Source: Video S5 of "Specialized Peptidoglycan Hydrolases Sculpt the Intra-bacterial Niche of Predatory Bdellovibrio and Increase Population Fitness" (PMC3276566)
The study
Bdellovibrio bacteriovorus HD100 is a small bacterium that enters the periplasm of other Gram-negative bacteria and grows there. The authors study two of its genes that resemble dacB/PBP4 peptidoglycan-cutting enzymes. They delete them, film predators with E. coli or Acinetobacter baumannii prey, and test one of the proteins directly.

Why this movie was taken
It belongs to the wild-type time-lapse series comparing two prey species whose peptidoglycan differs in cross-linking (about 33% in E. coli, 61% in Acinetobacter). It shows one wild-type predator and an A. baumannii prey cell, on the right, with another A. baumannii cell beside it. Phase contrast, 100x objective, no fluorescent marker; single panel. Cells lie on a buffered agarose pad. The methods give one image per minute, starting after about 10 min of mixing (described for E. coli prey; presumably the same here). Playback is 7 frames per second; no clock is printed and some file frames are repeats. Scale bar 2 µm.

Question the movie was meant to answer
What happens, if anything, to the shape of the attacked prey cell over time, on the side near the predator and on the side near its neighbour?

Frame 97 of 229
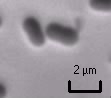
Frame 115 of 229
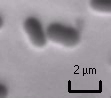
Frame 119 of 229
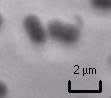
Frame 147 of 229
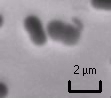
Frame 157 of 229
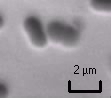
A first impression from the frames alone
The prey wall relaxes along the whole cell while the predator is still outside. Seen in the frames: the prey's halves broaden slightly by frame 97 and clearly by frames 144-150. A predator of nearly constant projecting length stays on the far-pole shoulder throughout, and the neighbour in the same focus stays slim. Established: rod width is held by cross-linked peptidoglycan, and Bdellovibrio secretes PBP4-like endopeptidases that round prey. Inference: enzymes are delivered through the attachment site before the body passes in and spread through the periplasm, because the half away from the docking site widens too. In a wall reported as 61% cross-linked, rounding would then be a pre-entry step and not a result of occupation. Other possibilities are activation of the prey's own hydrolases, or enzymes left by the earlier flank visitor.

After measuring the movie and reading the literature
Prey swells all over before predator enters
In this movie a bacterium under attack by Bdellovibrio widens along its whole length about 20 images (about 20 minutes) before the predator visibly goes in, which is real but is already measured, pictured and explained in the source paper.

What cannot be tested comes first: no movie shows an enzyme, a delivery route or cross-link content, so the cause is inferred. What can be seen is shape and the position of the predator.

In this movie the one attacked A. baumannii cell widens in both halves while the predator is outside, and the one neighbour does not. The file holds 64 distinct images. After correcting for focus with the neighbour, there is no clear widening before frame 95. At frames 96-118 the far half is 4.3 residual SDs and the near half 3.6 SDs above baseline, rising to 6.2 and 9.0 at frames 119-145. The predator's outer end keeps its distance through frame 143 and collapses at frames 168-171. The lead is about 20 images, nominally 20 min. The near half leads for a time, a small insertion after frame 146 is possible, and more than half of the far-side change comes during or after entry.

Widening before visible entry occurs in 3 of 3 wild-type-attacked prey that I measured. In S2, also A. baumannii, it precedes the predator's disappearance by about 20 images. In S1, E. coli, the lead is short and the effect small. S6 was only viewed. The mutant controls are two cells. S4 shows no significant trend (p = 0.08) but drifts up in mid-movie. S3 widens by about 6%, mainly after the predator is gone from the outside. The mutants therefore reduce the change without strictly abolishing it.

The best explanation is that Bd3459 and Bd0816 are secreted by the attached predator and loosen the wall beyond the contact site. The support is genetic and biochemical: under 10% of double-mutant prey were rounded against 100% for wild type, and active Bd3459 alone rounds E. coli. A contribution from the prey's own enzymes is not excluded.

None of this is new. The paper reports A. baumannii rounding on average 10.7 min, and up to 26 min, before invasion in 50 cells, says no wild-type predator entered before rounding its prey, and pictures it in Fig 3D. For this movie it states that de-cross-linking is not confined to the contact site. Its Discussion says the enzymes are secreted during attachment. Predators that round prey without entering are also published.

A faint waist around frame 143 resembles a septal zone, which Bd3285 cuts in E. coli, but it is one cell and under a pixel on the far side. The finding is real, sensibly interpreted and already in the source, so I score it low.

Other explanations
1. Focus, halo or paling artefact as the whole explanation: 3%. For: focus jumps; prey contrast falls from 100 to about 82. Against: the neighbour does not widen, and the excess survives the covariate in S5 and S2.
2. Hidden partial entry before frame 97: 5%. For: phase contrast cannot see the tip. Against: the outer end does not retreat until after frame 143, nor in S2 until after 104.
3. The prey's own hydrolases or turgor change as main cause: 5%. Against: the mutant leaves prey mostly rod-shaped. For: small width rise in S3 without the two enzymes; untested in A. baumannii.
4. Enzyme left by the earlier flank visitor: 2%. Against: no sustained width change follows frames 12-20, and S2 and S1 widen with their one attached predator. Not directly testable.
5. Ordinary growth: affects length (30.1 to 32-34 px), and the neighbour lengthens without widening.

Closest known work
PMC3276566 (source; opened passages and figures) is the nearest: same observation, prey, timing and mechanism. Left as new: only the width trace along the axis for one cell.
PMC4686830 (opened passages): a predator lacking Bd3460 attaches, rounds the prey and does not enter; E. coli prey.
PMC11003981 (opened passages): delta-bd0875 gives round, dead prey with no predator inside; E. coli prey.
PMC10127604 (opened passages): the septum-cleaving enzyme Bd3285; without it dividing E. coli prey stay dumbbell-shaped; relevant to the faint waist here.

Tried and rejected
Raw width without a focus covariate: it jumps with focus (for example at frame 119), so it was not used alone. Segmented minor axis in S5: contaminated by the predator at frames 146-154, so profile widths were preferred; in S2 and S1 the minor axis had to be used and may be partly inflated by the predator, most in S2 at frames 86-96. Summed predator darkness: rises as prey swells into the window. Widening at frames 73-95: rejected (1.2-1.6 SD). My first statement that mutant prey show no change: narrowed after a check. The waist was not promoted to a finding.

